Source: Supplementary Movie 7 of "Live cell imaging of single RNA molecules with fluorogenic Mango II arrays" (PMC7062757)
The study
The authors build a 24-copy array of Mango II, an RNA aptamer that makes the dye TO1-Biotin fluoresce when bound, and test it for imaging RNA in live and fixed cells. For comparison with the established MS2 system, they make an RNA carrying a Mango array next to a 24-copy MS2 stem-loop array (M2/MS2-SLx24), expressed from a doxycycline-inducible promoter.

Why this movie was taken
It belongs to the live-cell tracking of the dual-tagged RNA and looks at signal in the nucleus. Live Cos-7 cells express the RNA together with NLS-tdMCP-mCherry, a red fluorescent coat protein that binds the MS2 stem-loops. Its nuclear localisation signal also sends unbound protein to the nucleus, so diffuse red signal is expected there. Only the mCherry channel is shown, in a single widefield panel; the Mango signal is not shown. Frames are 226 ms apart, with a min:sec clock running from 00:00 to 00:44. Scale bar 5 µm.

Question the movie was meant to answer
What do the mCherry-labelled RNA foci in the nucleus look like, and how, if at all, do their positions and brightness change over time?

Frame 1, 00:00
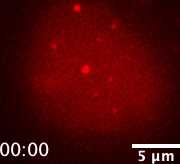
This is the nucleus of a live Cos-7 cell making an RNA that carries 24 MS2 stem-loops beside its Mango array. RNA polymerase II transcribes the doxycycline-inducible gene, and as the loops emerge and fold, NLS-tdMCP-mCherry binds them. A fully loaded RNA can gather up to 24 coat proteins, enough to stand out as a spot. Unbound coat protein, imported through its NLS, fills the nucleoplasm and explains the diffuse signal here, about 13 µm across and fading into a dimmer cytoplasm.

The RNA is already present and labelled. Two foci are much brighter than the rest, one deep in the nucleus and one near its edge, while about half a dozen weaker ones are scattered between and around them. The bright foci probably hold several RNAs, perhaps nascent transcripts at active gene copies or clustered transcripts; the weak ones could be single released RNAs, or RNAs lying out of focus in this widefield view. mCherry alone cannot separate these.

Motion should help: in other cells, chromatin-tethered transcription sites jiggle within a small region, whereas released RNA-protein particles diffuse through the nucleoplasm, often over a micrometre or more within seconds. Brightness changes could reflect RNA gain or loss, focus or bleaching.

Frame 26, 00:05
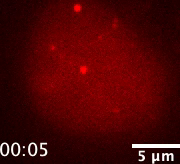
The labelled RNAs now separate by mobility. The two bright foci stay confined: over five seconds the edge focus moves only about 0.1 µm, and the deep one wanders back and forth within roughly 0.3 µm without travelling anywhere. Both stay bright. That fits RNA tethered to chromatin at active genes, though large trapped RNA clusters would behave similarly.

The weak foci are mixed, so dimness alone does not mark freely diffusing RNA. Several stay within a few tenths of a micrometre of where they began, and the focus near the nuclear edge resolves into two dim neighbours about 0.5 µm apart, probably two RNA particles held close together. Others are mobile: one below the deep focus shifts about 0.7 µm over the first three to four seconds and then disappears, another nearby is lost within the first second, and a third appears only briefly. These are probably released RNAs diffusing out of the focal plane. Bleaching or RNA decay is less likely, since the nucleoplasmic pool and bright foci persist.

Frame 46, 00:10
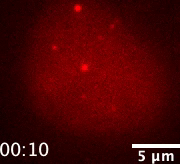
The two modes of RNA behaviour persist: most labelled foci stay held in place while a few RNAs pass through the focal plane. Both bright foci remain within about 0.2–0.3 µm of their 5-second positions with no sustained brightness change, still compatible with tethered transcription sites, although confinement alone does not prove transcription.

Several dim foci also only jitter locally, so some RNAs are probably trapped in chromatin pockets or bound to a slow structure. The edge pair moves more informatively: its members swing around and separate from roughly 0.5 to 0.7 µm, drawing closer in between. They are therefore probably two neighbouring particles, not one rigid complex.

Meanwhile, a faint focus sits about 1.3 µm beside the deep site for about two seconds, from 6 to 8 s, and is lost. Another comes up about 3 µm from the deep site by 9 seconds and is still there at 10. It lies only about 0.8 µm from where the mobile RNA vanished at 4 s, so the same RNA may have come back into focus, or a second one may have arrived. Arrivals as well as losses favour RNAs moving in and out of focus over bleaching. Neither can be traced back to a bright site, so I see no release event.

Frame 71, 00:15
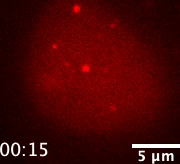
Individual RNAs keep passing through the focal plane while the brightest RNA foci stay put. The particle that came up about 3 µm from the deep site shifts by up to 0.5 µm within about a second and is lost by about 12 s, so it was visible for only around 3 s, consistent with an RNA moving out of focus.

By then another faint RNA appears 1.5–2 µm from the deep site, on the side facing the isolated, fairly bright dim focus, in the same place where an RNA showed briefly at 3–5 s. It is still near there at 15 s, shifting by up to about 0.5 µm and varying in brightness. It probably lingers in a local chromatin pocket, though I cannot exclude successive RNAs visiting the same region.

The dim focus in the nuclear half opposite the bright edge focus brightens by roughly half between about 11 and 14 s and then fades back, more likely a passage through best focus than RNA gained and lost. Both bright foci again move only about 0.2 µm, consistent with chromatin tethering. They show no clear stepwise gain or loss of RNA, but their centres are at the display's ceiling, so small changes would be hidden. The edge pair remains together about 0.5–0.8 µm apart. A dim focus near it, until now jittering in place, fades almost to background, more likely a focus change than RNA decay.

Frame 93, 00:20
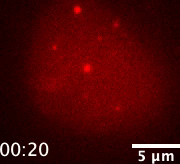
Dim RNA foci keep appearing and fading at particular places, which favours RNAs that hover locally and move in and out of focus over RNAs that cross the nucleus quickly. The focus inward of the edge pair, almost lost at 15 s, flickers faintly near the same spot from about 16 s and is clear again by 20 s. It is probably the same particle returning to focus, which supports defocus over RNA decay.

The faint RNA 1.5–2 µm from the deep site stays within about 0.3 µm until roughly 19–20 s, then is lost. From 17 s another is seen, intermittently, about 3 µm from that site, away from the bright edge focus. It appears within about 0.3 µm of where the RNA lost at 12 s had been, so that RNA had probably dropped out of focus rather than left, or the same pocket has been filled again.

Both bright foci stay bright and within about 0.3 µm. Some of their jitter looks shared, so the nucleus or stage may contribute to it alongside chromatin motion. The dim focus in the nuclear half opposite the bright edge focus drifts about 0.4 µm, showing that its hold is loose. The edge pair turns and appears to draw closer, to about 0.5 µm.

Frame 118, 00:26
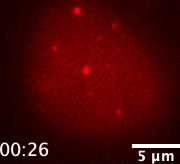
The RNA held loosely near the deep site changes position without escaping. The faint particle seen about 3 µm from that site, away from the bright edge focus, remains there to 22 s, shifts about 0.5 µm toward the site by 23–24 s, then stays locally confined. It brightens and dims between seconds, so it is probably one RNA moving between neighbouring chromatin pockets and bobbing through focus, though a swap with another particle is possible.

Another RNA comes up about 2.5 µm from the deep site, on the side away from the isolated dim focus. It is sharp at 22 s, fades, and returns brighter at 24–25 s, wandering within roughly half a micrometre and weakening again by 26 s, so it too looks corralled rather than freely diffusing. A faint focus also appears for about 1.5 s around 24–25 s where the earlier lingering RNA was lost, so that pocket is either revisited or still occupied out of focus. The particle inward of the edge pair again weakens and returns by 26 s.

Both bright foci stay bright and confined within about 0.3 µm, with no visible RNA release. The opposite dim focus drifts about 0.35 µm, partly in the same direction as the deep focus, so shared nuclear or stage movement may explain some of it.

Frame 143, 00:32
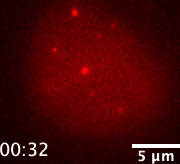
The persistent RNA foci now begin to turn together, as if the nucleus were rotating and carrying them. Over about five and a half seconds the bright edge focus, the isolated dim focus and the opposite dim focus each move about 0.25–0.35 µm, in different directions, while the deep focus moves little. A shared turn of roughly 3° accounts for nearly all of this, leaving less than 0.1 µm for any one focus. The opposite dim focus makes most of its shift between 30 and 31.5 s and stays there.

The faint RNA that moved toward the deep site stays about 2.4–2.8 µm from it, roaming only about 0.3 µm. This lasting confinement favours one particle in a local chromatin pocket over a series of visitors, though I cannot rule out a swap. The RNA inward of the edge pair fades from about 27 s and returns near the same spot at 32 s, again fitting defocus. The RNA on the side of the deep site away from the isolated focus is clear again at 27–28 s, is lost, and reappears at 30–31.5 s, so its region is revisited or stays occupied partly out of focus.

The bright edge focus becomes slightly dimmer, by roughly 15%, from about 26–28 s. Defocus during the turn could cause this, and so could RNA loss; no particle is seen leaving.

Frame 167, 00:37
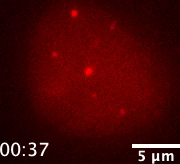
The isolated dim RNA focus now moves more steadily than before, creeping about 0.45 µm away from the bright edge focus over five seconds. It stays in focus, and the other persistent foci keep turning the same way, together by about another 2°, so much of its creep is probably nuclear rotation with a small shift. What remains is under 0.2 µm and could be local chromatin motion. Free diffusion at the pace of the transient RNAs would probably have carried it out of view.

The deep bright focus ends about 0.3 µm from where it began, the opposite dim focus about 0.3 µm, and the edge focus only 0.1–0.2 µm. Such unequal shifts rule out a simple stage drift. The faint RNA near the deep site moves only 0.1–0.2 µm overall and keeps 2.2–2.7 µm from that site.

From about 35.5 s the deep focus gains a weak, blurred extension reaching roughly 0.5–1 µm toward the edge pair, strongest near 36 s. It could be an out-of-focus RNA lying beside the site or one just leaving it; nothing separates clearly yet. The RNA inward of the edge pair fades again within a second, leaving at most a blurred trace, and the opposite focus dims briefly and recovers, fitting defocus. Both bright foci stay bright.

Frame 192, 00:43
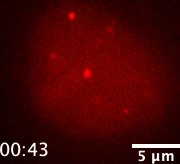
A faint RNA emerges beside the bright deep focus, the closest the system has come to a visible release. The blurred extension on the side facing the edge pair strengthens from about 38 s, stretches to over 1 µm at 39 s, and at about 39.8 s a discrete focus stands 1.3 µm from the site, fading within about half a second. This is what a transcript detaching and diffusing out of focus would look like. An unrelated RNA passing beside or over the site would look similar, and the deep focus shows no matching loss, although its centre is at the display's ceiling.

The persistent foci go on turning together, by about 3° over nearly six seconds. The bright edge focus moves about 0.35 µm and the deep one about 0.2 µm, yet they stay about 6.2 µm apart. The opposite focus moves about 0.4 µm in a different direction, as rotation predicts, and little more than 0.1 µm is left over for any focus.

The faint RNA 2.5 µm from the deep site shifts about 0.35 µm by 39 s and is nearly lost by 40 s; a diffuse trace close by until 43 s suggests it has defocused, though another particle is possible. The edge pair merges visually, then resolves again about 0.8 µm apart, and the RNA inward of it faintly returns.

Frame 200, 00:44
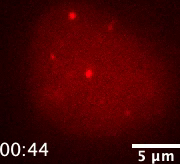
The nucleus ends the movie still holding both bright RNA foci in place, while dim RNAs continue to come and go over the last two seconds. The deep focus shifts about 0.1 µm and the edge focus under 0.1 µm, with no clear RNA gain or loss.

One faint RNA shows 0.8–1 µm from the isolated dim focus, on the side toward the deep site, for about a second and stays within about 0.2 µm of one place before blurring out. A weak smear was already there near 42 s, so it is probably an RNA hovering near the focal plane rather than one released from the isolated focus.

The faint RNA near the deep site sharpens at 43–44 s about 2.9 µm from it, then shifts about 0.5 µm to roughly 3.2 µm, so that RNA has either left its earlier pocket or been replaced. The opposite focus dims, the RNA inward of the edge pair fades, and the pair blurs into one elongated signal, all more likely focus changes than decay. Showing transcription would need a drug or gene-locus marker.

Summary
RNA polymerase II transcribes the induced gene, and NLS-tdMCP-mCherry binds the RNA's MS2 loops, making RNA foci against a nucleoplasm filled with unbound coat protein. Transcription and labelling began before the movie. Two bright foci, one deep and one near the nuclear edge, persist from 00:00 to 00:44 and probably hold several RNAs. A few dim foci also persist: an isolated one, one opposite the bright edge focus, and a pair near the edge. Other RNAs fade and return at the same few places: inward of the edge pair, and in three pockets 1.5–3 µm from the deep site. One of these pockets, on the side away from the bright edge focus, is occupied almost continuously from 17 s to the end. Most of these RNAs therefore look corralled and bobbing through focus rather than crossing the nucleus.

The bright foci are displaced about 0.65 and 1.0 µm overall, yet their separation stays near 6.2 µm and the isolated focus remains 3.6–4.1 µm from the deep one. Mostly after 26 s, the persistent foci turn together by 8–9°, and the uneven pattern of the nucleoplasmic coat protein turns with them. The nucleus probably rotated, carrying foci held in its chromatin; the isolated focus's "creep" at 32–37 s need not mean a loosening hold.

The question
The movie answers this partly. The foci are compact spots of unequal brightness: two bright and several dim, seen at 00:00 and still present in 00:44. Relative to one another the bright ones barely move; comparing 00:26, 00:37 and 00:44 shows that much of their displacement is shared turning. Their centres are clipped in the display, so steps of one or a few RNAs could be hidden; from their rims, the edge focus dims by roughly 15–20% after about 26 s, while the deep one dips by a similar amount and recovers. The opposite focus becomes brighter, briefly at 11–14 s and again after about 24 s. Refocusing as the nucleus turns could explain all of these. The movie cannot establish whether bright foci are transcription sites, how many RNAs each contains, or where most transient RNAs originate. One focal plane and mCherry alone leave these open.

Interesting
1. The nucleus seems to rotate 8–9° within about 18 s. In other cells, slow-moving cells with round nuclei show nuclear rotation, and microtubule motors and actin acting through LINC complexes position the nucleus (PMC6527386). Movement of the whole cell could also drive it. I am confident of the shared turning, but not of its cause. Test by tracking labelled chromatin and cytoplasmic landmarks, with and without nocodazole or LINC-complex disruption.

2. An RNA may leave the deep focus. A blurred extension grows on one side from about 36 s, and at 39.8 s a discrete faint focus stands 1.3 µm away before vanishing. It could be a released transcript, or an RNA passing beside the site. Confidence in the event is good, in release low. In another MS2 reporter the large nuclear foci are transcription sites and the small dots are mRNAs (PMC9537521), which makes release plausible. Test with fast 3D imaging, a gene-locus label and transcription inhibition.

3. The edge pair stays roughly 0.5–0.8 µm apart, while turning and sometimes blurring together. It could be two neighbouring gene copies, replicated sister loci, or two RNAs sharing a pocket. The opposite focus is another puzzle: most of its 1.3 µm displacement is rotation, but its distance from the deep focus grows from about 5.2 to 5.6 µm. I am fairly sure the pair is two particles, but their identity is a guess. Test with DNA FISH or a locus tag, plus a replication marker.

